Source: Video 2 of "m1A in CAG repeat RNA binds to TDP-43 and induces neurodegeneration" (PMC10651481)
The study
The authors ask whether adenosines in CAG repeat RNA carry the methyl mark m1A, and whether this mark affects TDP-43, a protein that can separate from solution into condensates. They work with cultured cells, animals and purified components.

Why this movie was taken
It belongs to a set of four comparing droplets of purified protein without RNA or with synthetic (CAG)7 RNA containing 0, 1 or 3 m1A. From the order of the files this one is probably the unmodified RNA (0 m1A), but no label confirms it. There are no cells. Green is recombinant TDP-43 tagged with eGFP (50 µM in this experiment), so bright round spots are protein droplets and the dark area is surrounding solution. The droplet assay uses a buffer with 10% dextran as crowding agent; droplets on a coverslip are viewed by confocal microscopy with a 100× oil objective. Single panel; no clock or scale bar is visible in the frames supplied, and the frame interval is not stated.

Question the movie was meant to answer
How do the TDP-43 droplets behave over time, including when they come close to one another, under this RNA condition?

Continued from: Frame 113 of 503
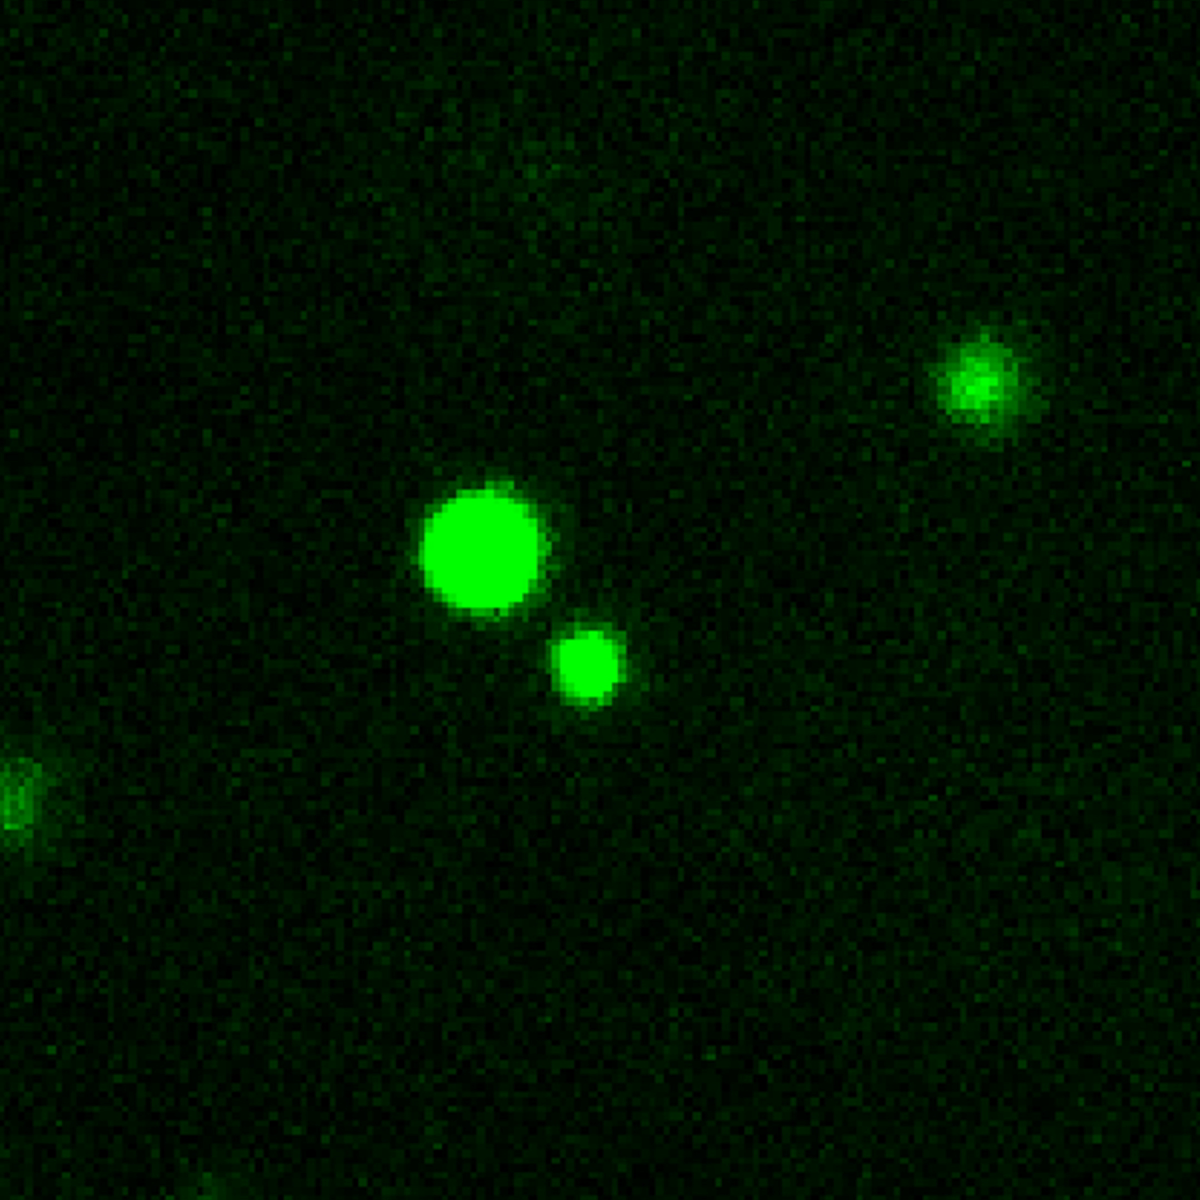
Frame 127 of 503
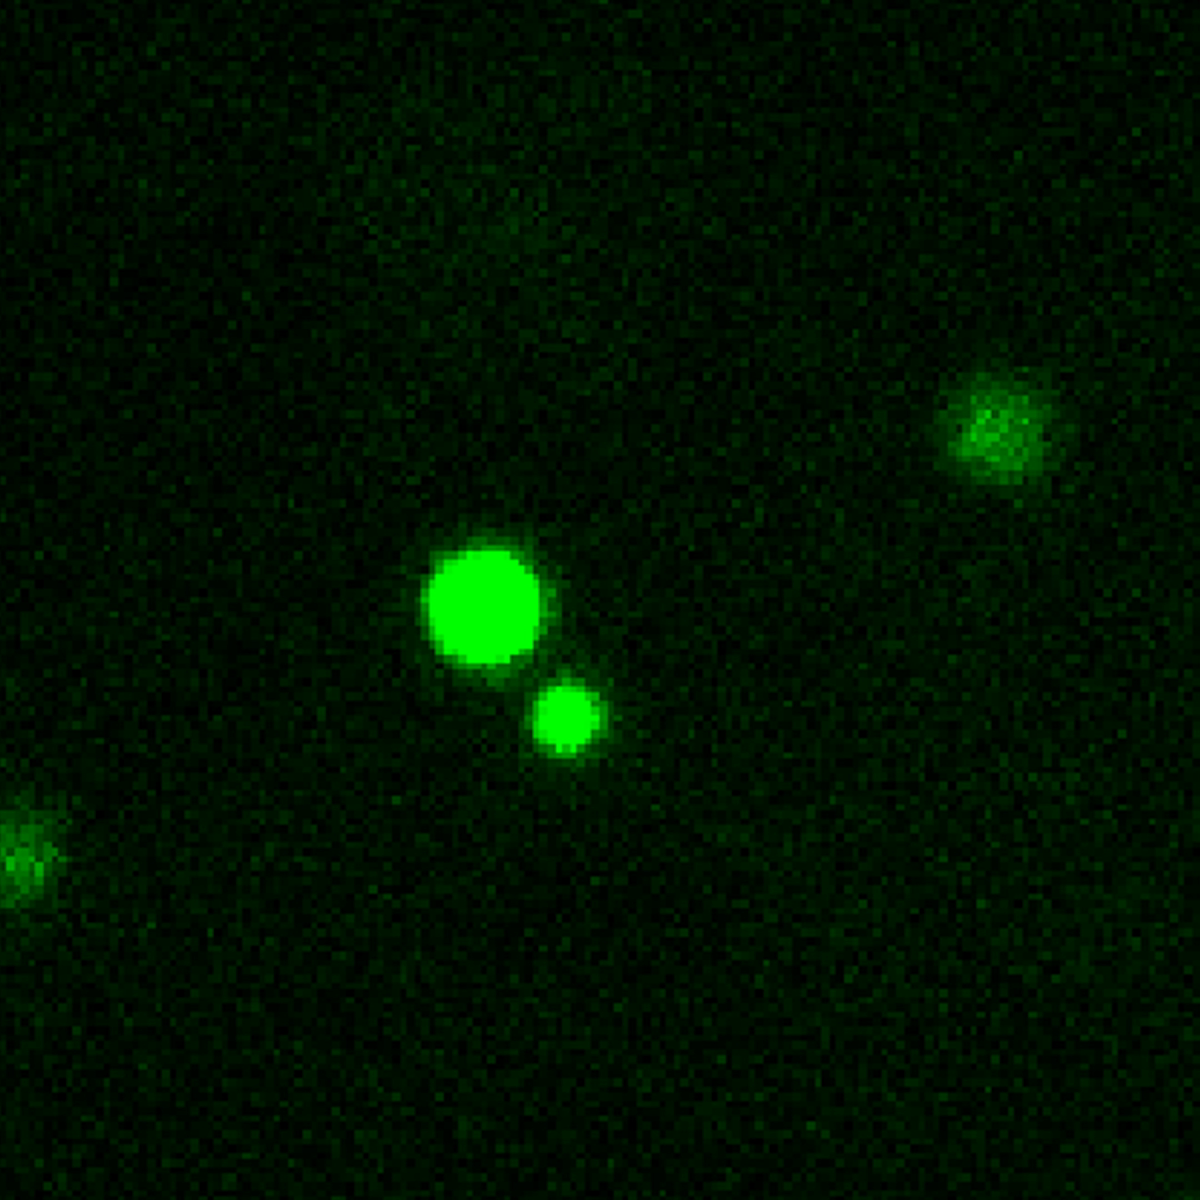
The small TDP-43 droplet has wandered back toward its large neighbour, and the pair is again about as close as before their last separation, still unfused. Their centre-to-centre distance fell by a little over a tenth, and the line joining them turned by several degrees. All four droplets share nearly the same drift, but the small one also slid sideways toward the large one, while the out-of-focus distant droplet slid the opposite way. Independent steps like these, with the smaller sphere making the approach, fit Brownian motion better than a uniform flow, though height-dependent flow could contribute.

Repeated return to this spacing keeps weak depletion attraction possible but does not demonstrate it. The narrow gap holds only faint signal, probably blur, and both droplets stay round with no neck, so contact is unproven and their material state remains untested. The distant droplet's broader, dimmer image most likely reflects defocus, not dissolution.

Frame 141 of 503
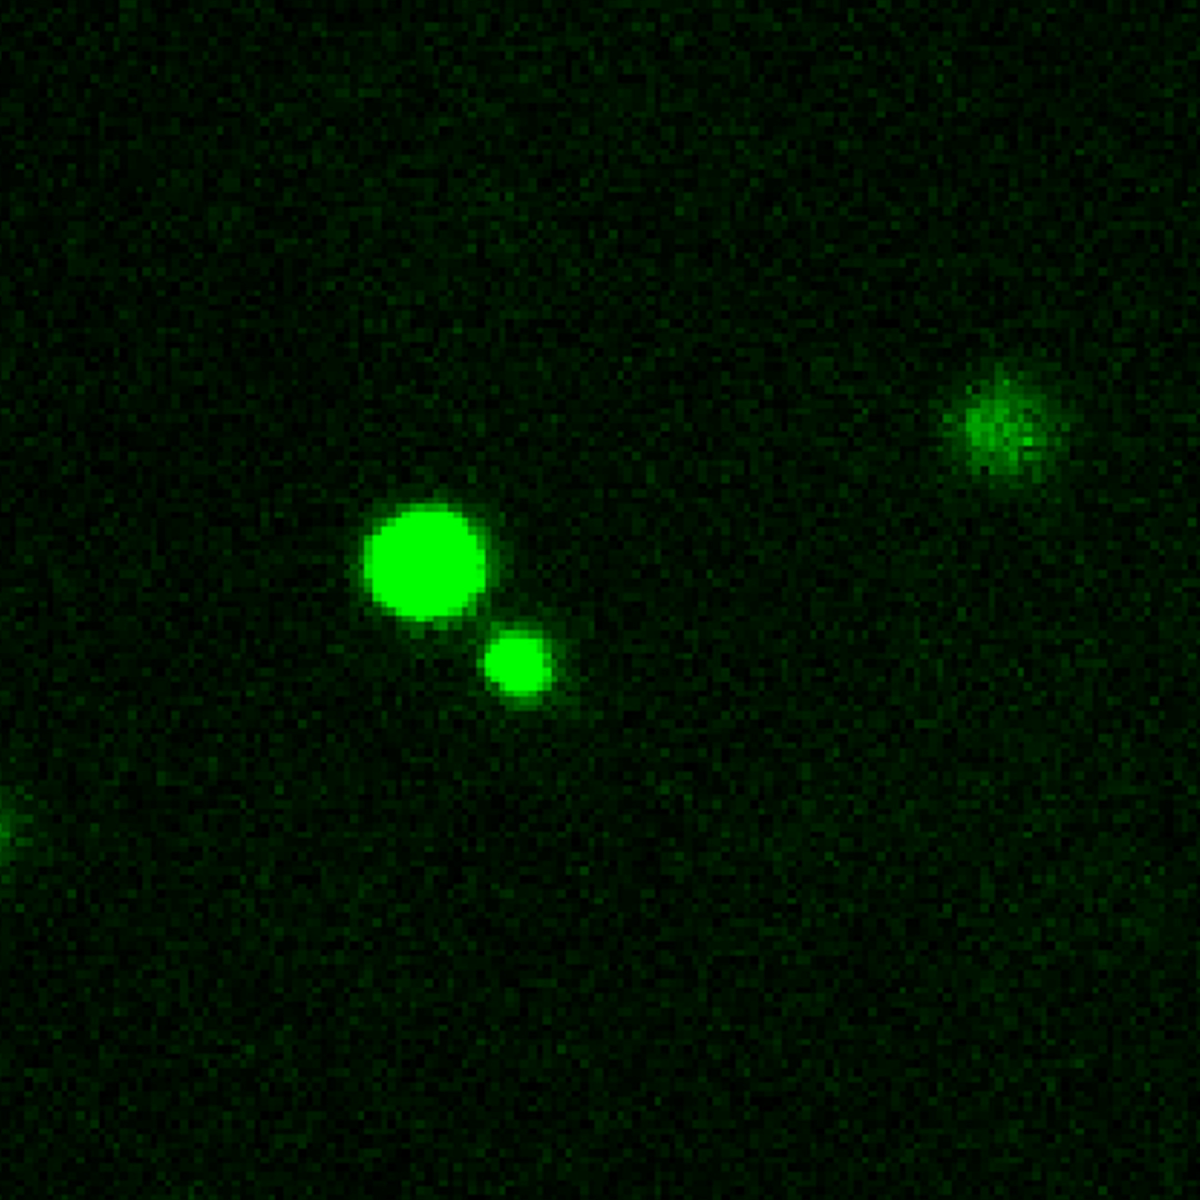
The two TDP-43 droplets travelled as a pair, still unfused, while the distant dim droplet hardly moved. That contrast rules out uniform stage drift as the whole explanation. Height-dependent flow is likely, with the out-of-focus droplet perhaps in slower fluid nearer the coverslip, though a Brownian step could also have cancelled its drift. The faint droplet at the field edge moved roughly with the pair and is now mostly out of view.

Within the pair, centre-to-centre distance barely changed, while the line joining them turned by six or seven degrees. Such co-travel keeps weak depletion attraction plausible, but shared flow and hydrodynamic coupling, in which each sphere drags fluid past the other, would also hold them together briefly. The turn fits loosely associated spheres, yet a stuck doublet could also tumble this way.

The dim gap remains, with no neck. The large droplet's slight widening along one axis probably reflects motion during scanning, so its material state is still untested.

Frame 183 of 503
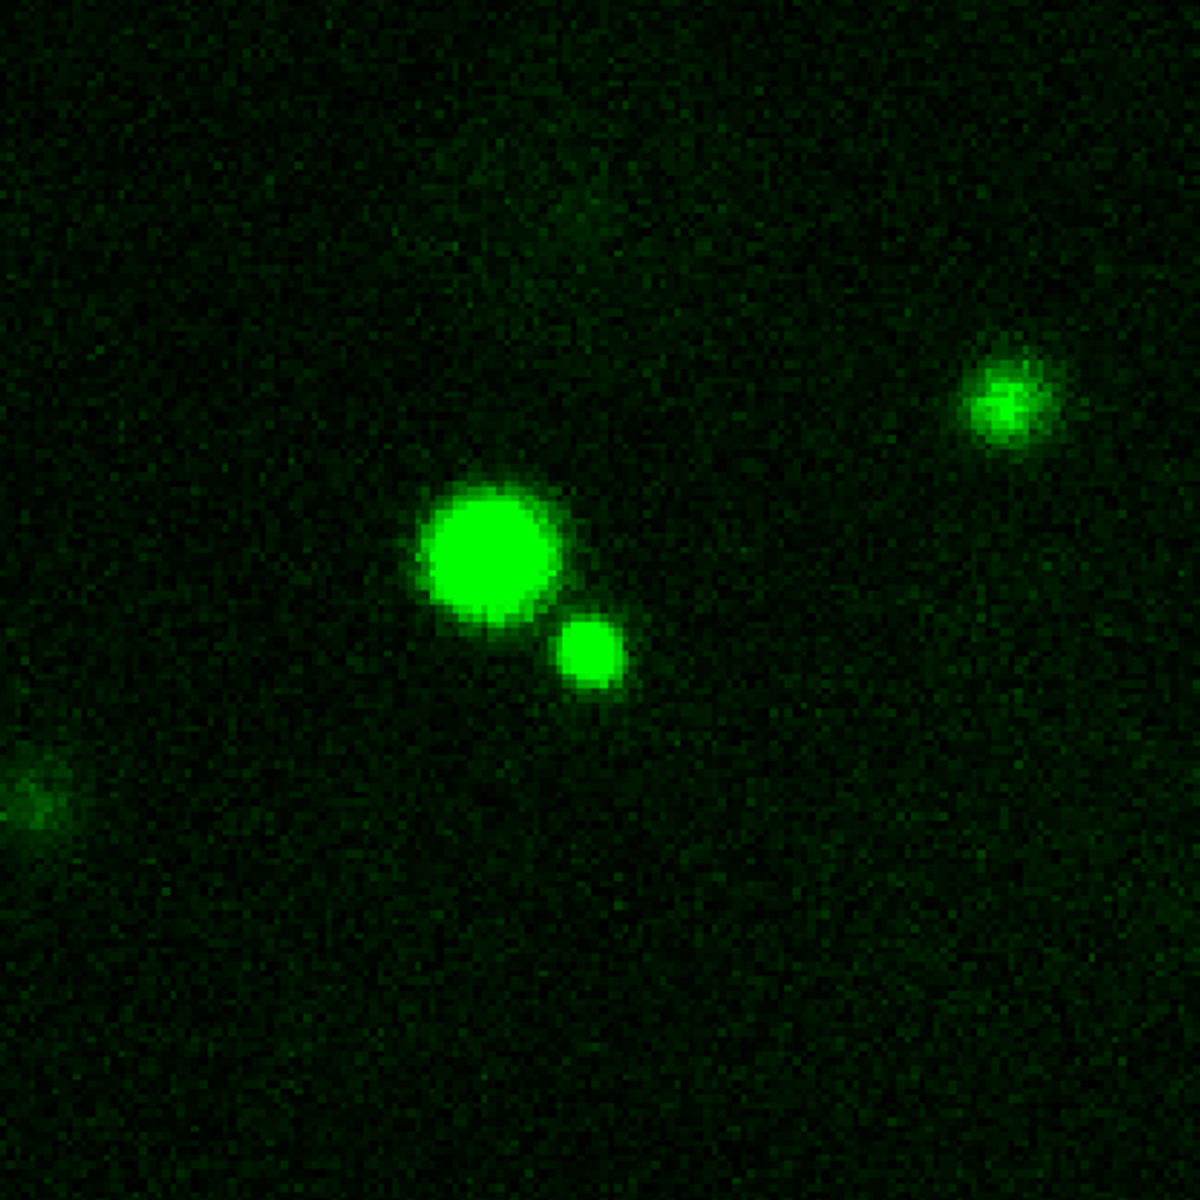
The two TDP-43 droplets keep almost the same spacing but swing around each other and back, still unfused. The line joining their centres turned by roughly 15 degrees and then mostly reversed, while centre-to-centre distance varied by only a few percent. Thermal motion explains this reversible turning better than steady shear, and the persistent spacing again makes weak depletion attraction or sparse surface contacts plausible. A rigid doublet is less favoured: in the return swing the large droplet did most of the moving, whereas a freely tumbling pair should pivot nearer its large member.

Drift also reversed for the outer two droplets: both first moved back while the pair hardly followed, then advanced again, so unsteady flow that differs with height remains likely.

The narrow gap looks slightly smaller because the large droplet's image widened, probably from focus, just as the distant droplet sharpened. No neck or flattening has formed, so liquid or gel is still untested.

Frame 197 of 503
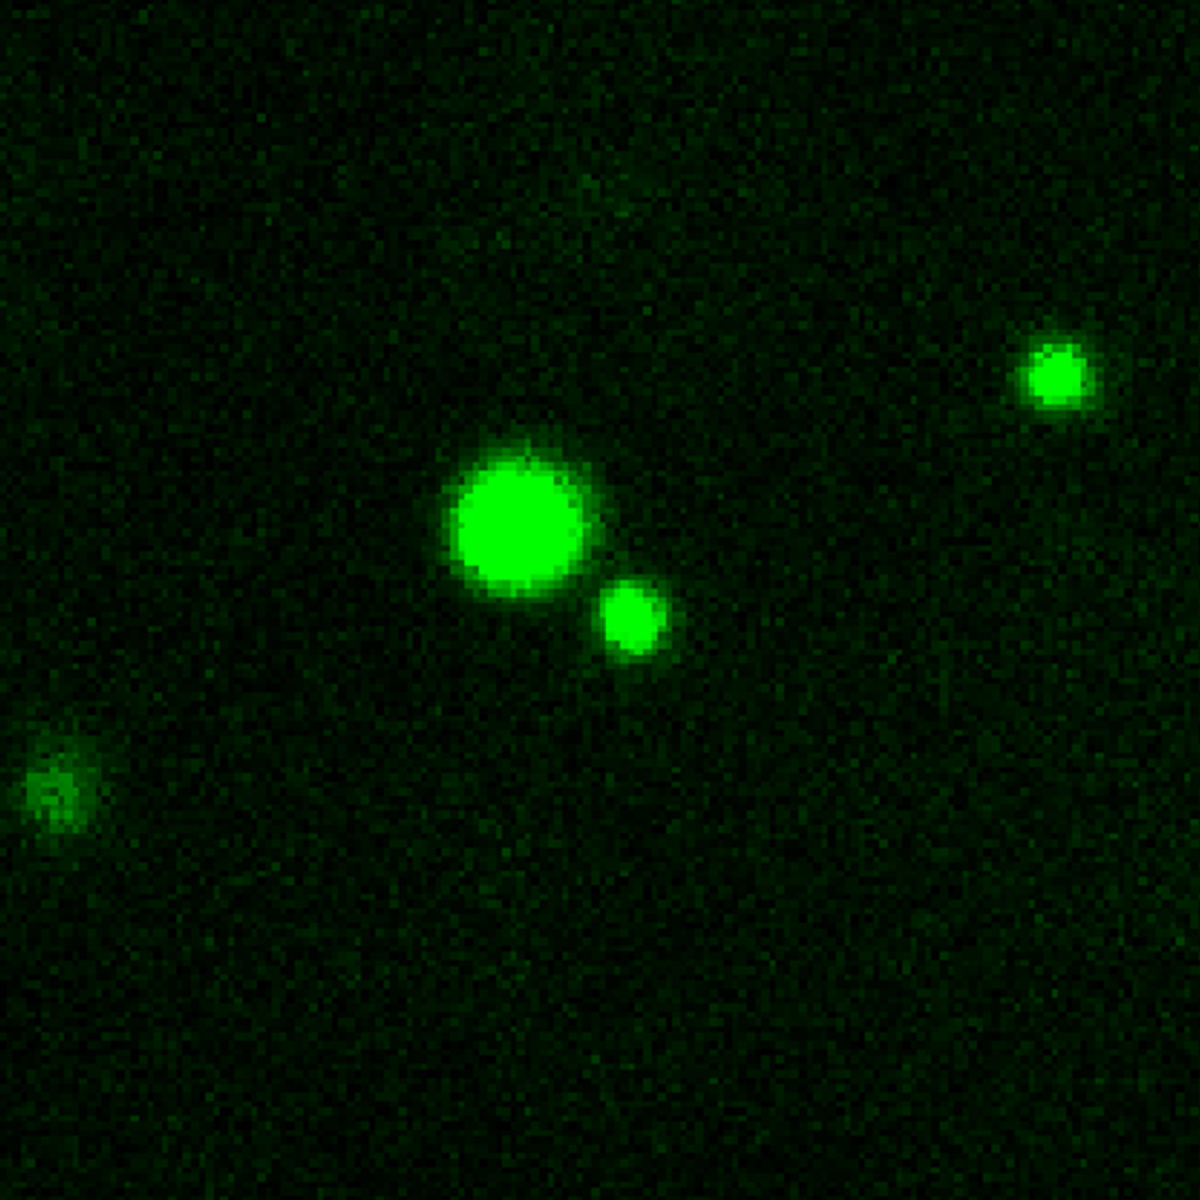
The small TDP-43 droplet has slipped slightly away from its large neighbour, and the two remain unfused. Their centre-to-centre distance grew by about five percent and the line joining them turned by four or five degrees, because the small droplet travelled about a quarter farther along the shared drift. Changes this small are within the pair's earlier wandering, so they fit Brownian motion, with uneven flow contributing, and neither prove nor exclude weak depletion attraction.

The distant droplet moved about as far as the small one, while the faint droplet at the field edge moved less than half as far. This spread again rules out pure stage drift and supports flow that varies with height or position. Both outer droplets brightened, most likely by coming closer to focus rather than by recruiting protein.

The gap near the pair holds only faint, blur-like signal, with no neck, so liquid or gel remains untested.

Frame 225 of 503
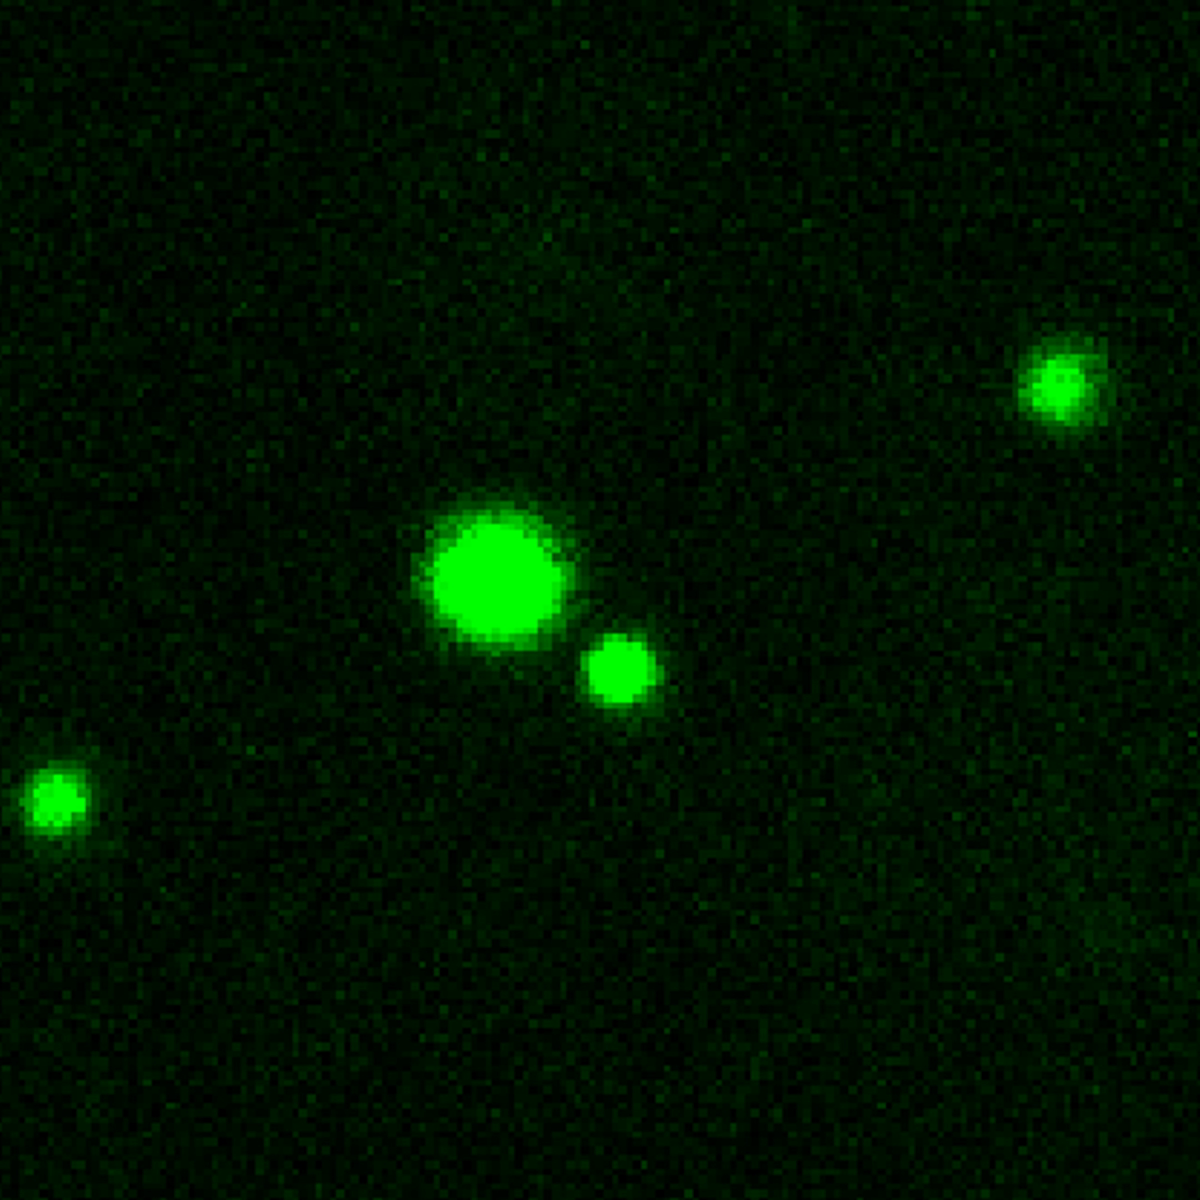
The TDP-43 pair travels back and forth together, still unfused, with the two droplets reacting almost alike to a drift that changed direction partway through the interval. All four droplets first moved one way and then reversed. On the return leg the pair covered roughly one and a third to two times the distance of the outer droplets, which ended near their starting points. Fluctuating flow that differs with height or position fits this better than pure stage drift, with Brownian steps added on top.

Over that long return leg, the pair's spacing and orientation barely changed, so shared local flow and hydrodynamic coupling are enough to explain the co-travel. Weak depletion attraction remains possible. A rigid joint is unlikely, because dark solution separates two round bodies with no neck.

The droplet at the field edge became compact and bright as the opposite distant one blurred, probably because they sit at different heights relative to the focal plane; neither needs to have gained or lost protein. Liquid or gel is still untested.

